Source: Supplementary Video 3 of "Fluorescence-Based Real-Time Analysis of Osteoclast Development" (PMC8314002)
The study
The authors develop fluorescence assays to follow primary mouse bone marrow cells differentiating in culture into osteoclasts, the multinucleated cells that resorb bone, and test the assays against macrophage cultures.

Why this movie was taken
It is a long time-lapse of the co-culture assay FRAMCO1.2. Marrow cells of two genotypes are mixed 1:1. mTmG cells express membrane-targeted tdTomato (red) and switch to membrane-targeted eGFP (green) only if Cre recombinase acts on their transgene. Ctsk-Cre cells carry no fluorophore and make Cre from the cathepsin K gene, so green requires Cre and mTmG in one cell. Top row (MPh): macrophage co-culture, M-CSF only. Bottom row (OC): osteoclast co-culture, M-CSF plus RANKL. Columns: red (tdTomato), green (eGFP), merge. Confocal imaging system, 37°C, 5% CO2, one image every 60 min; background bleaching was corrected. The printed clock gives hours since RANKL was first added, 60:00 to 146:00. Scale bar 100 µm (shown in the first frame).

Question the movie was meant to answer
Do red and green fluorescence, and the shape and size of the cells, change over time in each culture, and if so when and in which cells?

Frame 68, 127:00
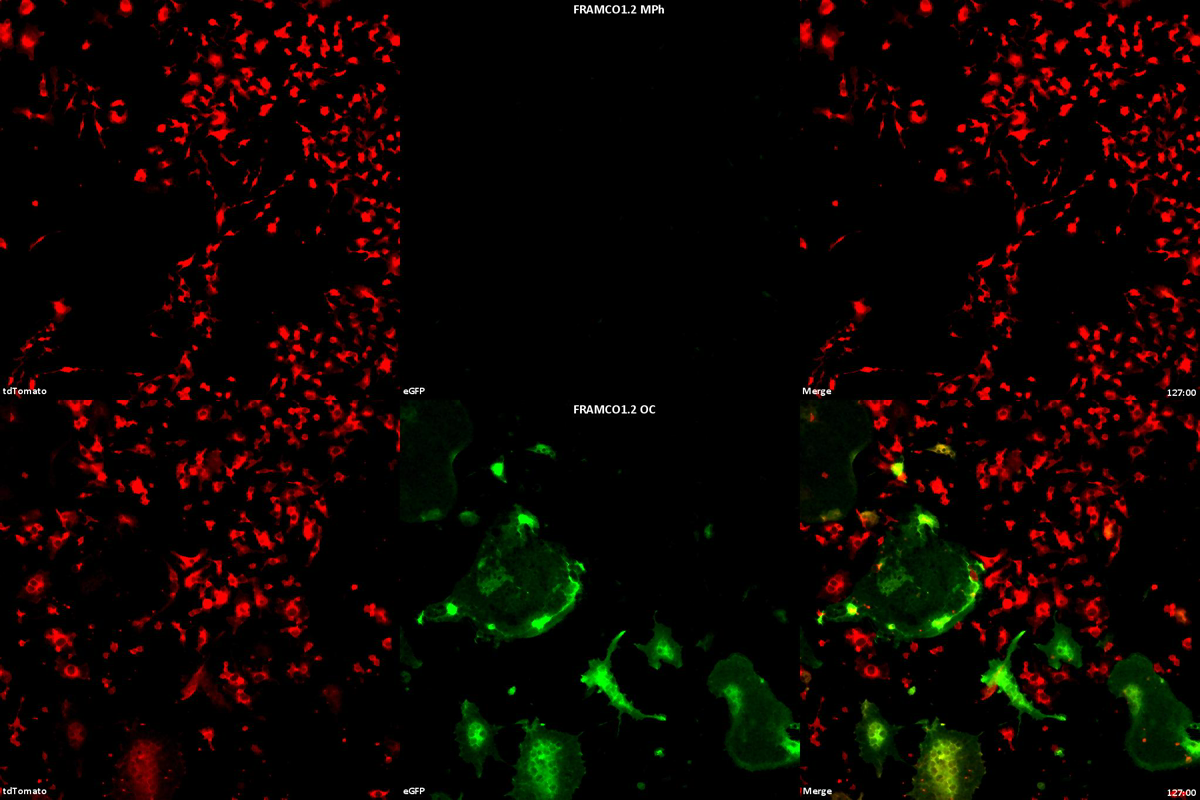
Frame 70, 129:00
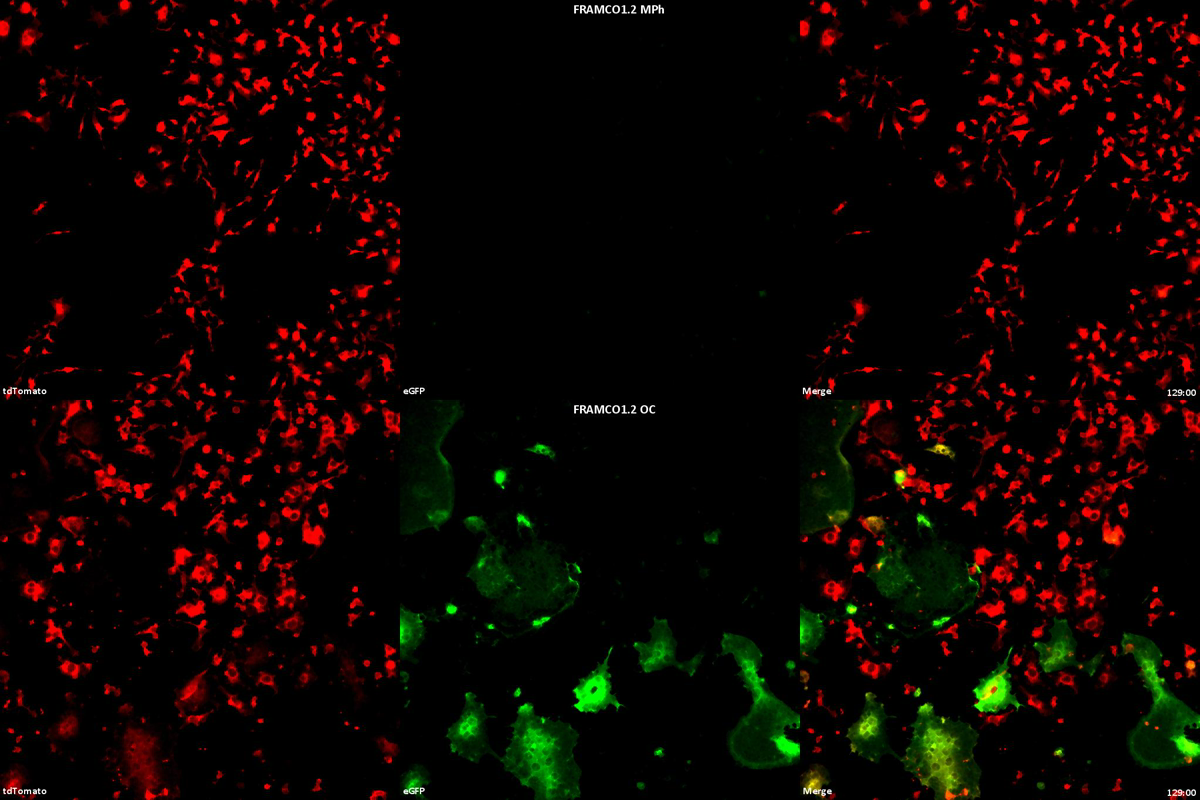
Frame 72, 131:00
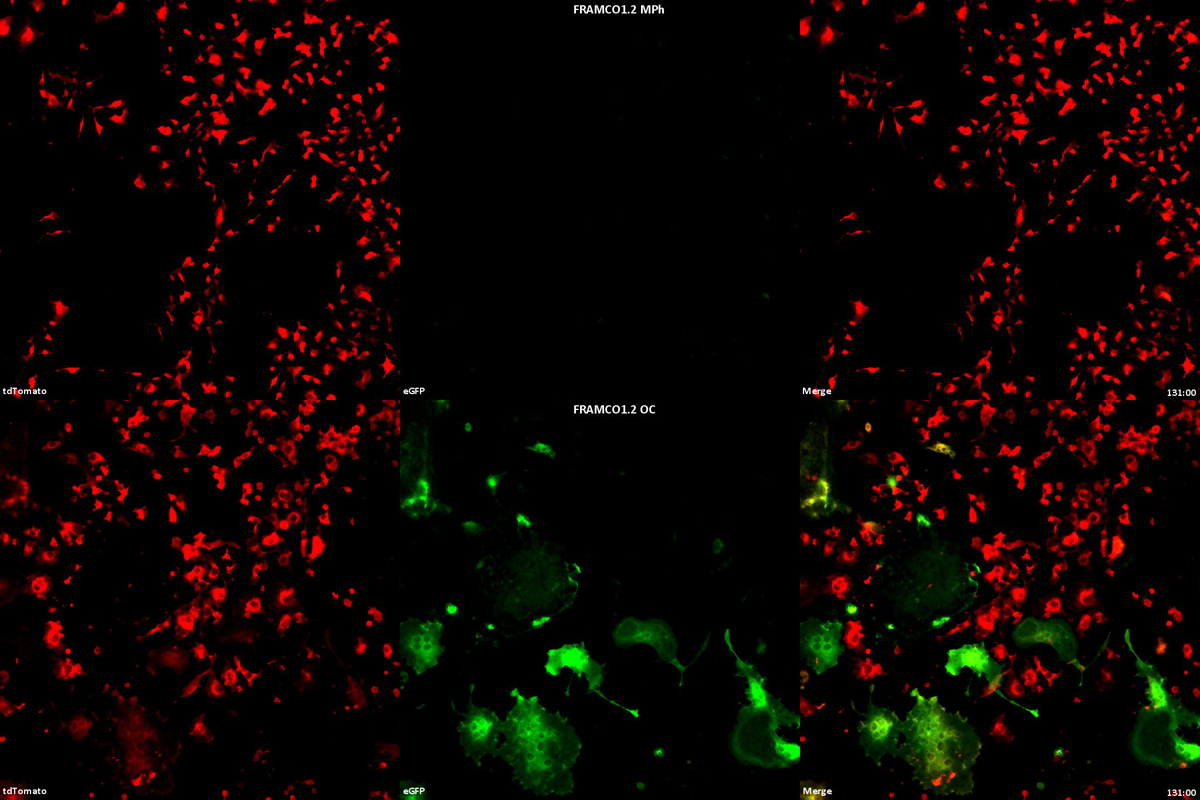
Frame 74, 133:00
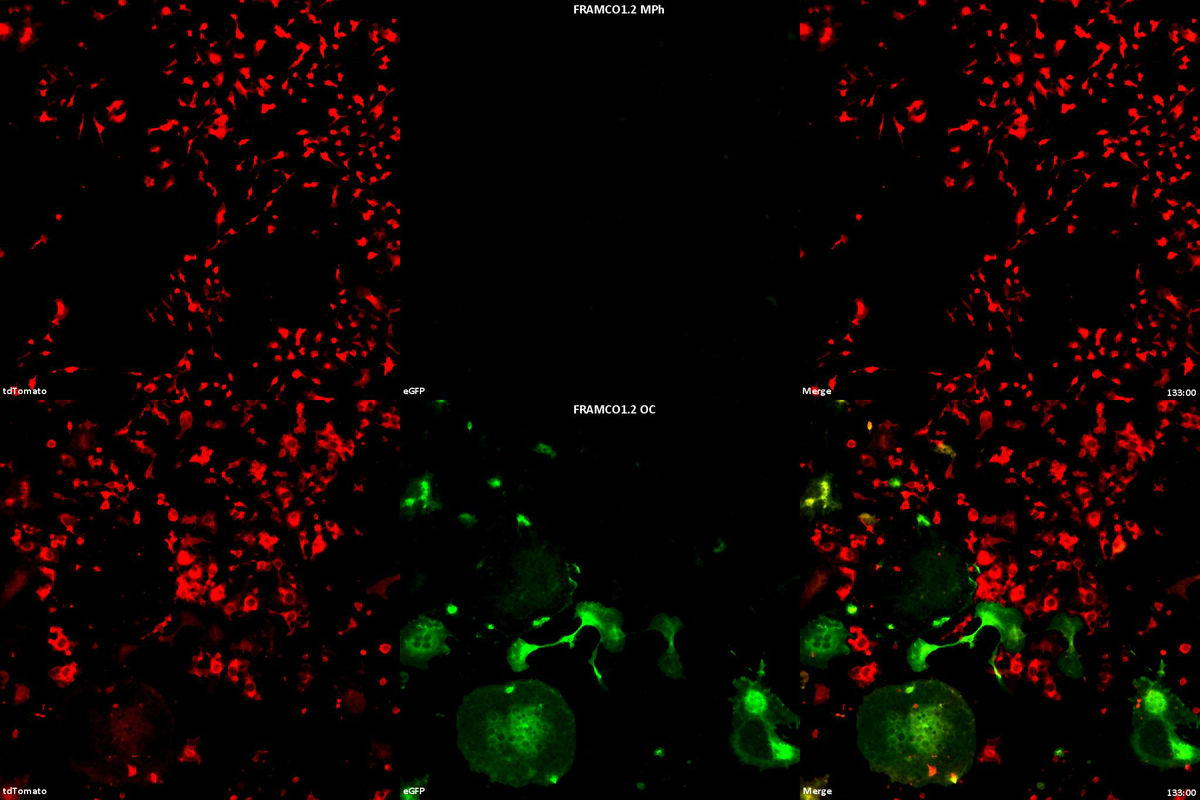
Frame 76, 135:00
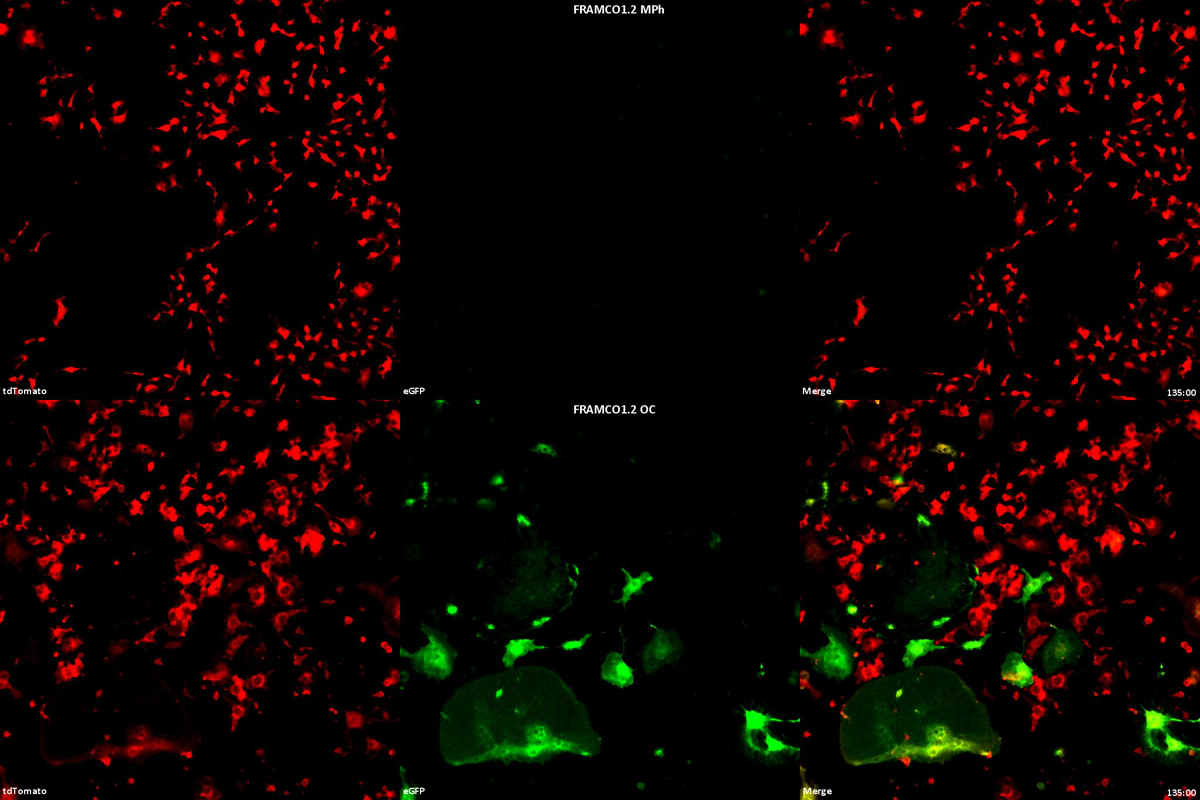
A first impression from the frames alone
Small tdTomato cells crowd around the dead giant's footprint but hardly enter it for about 20 h. Seen: from 126 to 146 h a faint eGFP-positive patch keeps the dead osteoclast's place. It stays almost free of tdTomato cells while small cells crowd its margin, most densely on one flank around 129-137 h. Known: macrophages usually clear corpses and occupy free substrate. Inference: the residual membrane or altered substrate may be non-adhesive or repellent, or lack 'eat me' signals, so the death leaves a lasting exclusion zone. Alternatively, unlabelled Ctsk-Cre cells may fill the patch, or a thin part of the giant may survive there.

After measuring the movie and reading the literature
Visible cells slow to enter dead osteoclast's footprint
After one giant bone-resorbing cell died, the visible red neighbouring cells stayed mostly out of the middle of its membrane footprint for about 20 hours, but half of the cells plated carry no label and could have been there unseen.

The test that would settle this, a nuclear dye or phase contrast over the footprint, cannot be run: half the plated cells carry no fluorophore. What follows concerns visible red cells only.

The central osteoclast of the RANKL culture broke up between 125 and 126 h. A dim membrane patch about 140 µm across stayed fixed to the plastic and slowly faded. Red cells covered 0.5% of it at 131 h and 6% at 146 h, against 13-17% of the field, and few random placements are as empty. Threshold and drift do not explain this.

Three parts of the first description fail. The margin was already crowded while the giant lived. The outer footprint refilled to field density within three to four hours. The patch itself is slowly entered from the crowded right side.

It also repeats poorly. Against random placements, 1 of 5 footprints in this film is clearly low in red, and that one only at 12 and 16 h when the whole footprint is counted; the upper middle is low at 4 h only, the bottom is borderline, and the other two are ordinary. Videos 1 and 2 show no comparable death.

Is the delay more than slow filling of a large gap? Ground left by living giants, pooled, refilled in about 4-10 h. The deep core of the central footprint stayed at 2-14% of field density to 16 h. That favours something left behind. But the control is weak: live-vacated patches are much smaller and 5 of 12 were still nearly empty at 12 h, and the bottom footprint's deep core refilled by 12 h. Two footprints also held little red after their diffuse green had mostly gone, and a strip beside the central patch is empty with no visible membrane.

Holes the size of cells open in the patch from about 138 h, mostly without a red cell. Unlabelled cells clearing the membrane would look like this; that is inference.

I lean to residue or altered substrate slowing entry (40%), with unlabelled cells (30%) and slow refilling (25%) close behind. No cause was tested.

The paper attributes the late loss of green to apoptosis, shows uncommented ghost outlines on Day 6 and plots only areas and nuclei. Membrane footprints of dying cells, engulfed by macrophages, are published. What is left as new is one osteoclast case that visible precursors were slow to enter.

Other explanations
1. Unlabelled Ctsk-Cre cells fill or clear the patch (about 30%). For: 1:1 mix, no fluorophore; many non-red nuclei in the paper's merge; cell-sized, mostly red-free holes open in the patch from ~138 h. With only 1 of 5 clear cases, a local unlabelled cluster is credible. Against: texture is static early, before ~138 h. The deciding test, nuclear dye or phase contrast on this field, does not exist in the film and cannot be run.
2. Plain slow edge-in refilling of a large space cleared by the living giant (about 25%; my first choice before the control). For: crowding precedes death, entry is from the crowded side, live-vacated patches are often empty at 12 h. Against: pooled live-vacated ground refills in 4-10 h.
3. Thin surviving part of the giant (under 3%): static, fading, fragmented.
4. Drift, threshold or bleaching artefact (under 3%): checks.
5. Missing 'eat-me' signals: untested; no annexin or phosphatidylserine stain.

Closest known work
Nearest: PMC12528690 (opened; Nat Commun 2025, 'footprint of death'). Same: dying adherent cells leave membrane anchored at the death site. Differs: there bone-marrow macrophages grab and engulf fibroblast footprints; here, in one osteoclast footprint, visible precursors mostly stay out of the core. Left as new: only that single well-measured osteoclast case and its slow refilling.
PMC10703810 (opened): osteoclasts on plastic fuse until apoptotic death; no footprint in the passages read.
PMC7801485 (not opened, abstract): osteoclast apoptotic bodies. PMC9023195 (not opened, abstract): migrasomes on retraction fibres taken up by neighbours.
Title/abstract searches found no paper on precursors avoiding a dead osteoclast's footprint.

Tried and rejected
Crowding as a response to death: rejected. Drift/threshold artefact and surviving giant: rejected. My earlier first choice, purely passive refilling, and my earlier 'four of five footprints low': both withdrawn after the live-vacated control and per-footprint null. Limits of these tests: patch chosen after the fact; placements favour the dense right side (median 0.16-0.26), which exaggerates rarity in the central case; live patches at most ~2,500 px; the matched-core version in a check drops bright residue and so gives no fair value for the central core (3.16, 3.49, 0.48 on 712 px at +4, +8, +12 h; these are fringe pixels). Automatic death search in Videos 1-2 gave no rupture on the sheets viewed. First script failed on import.

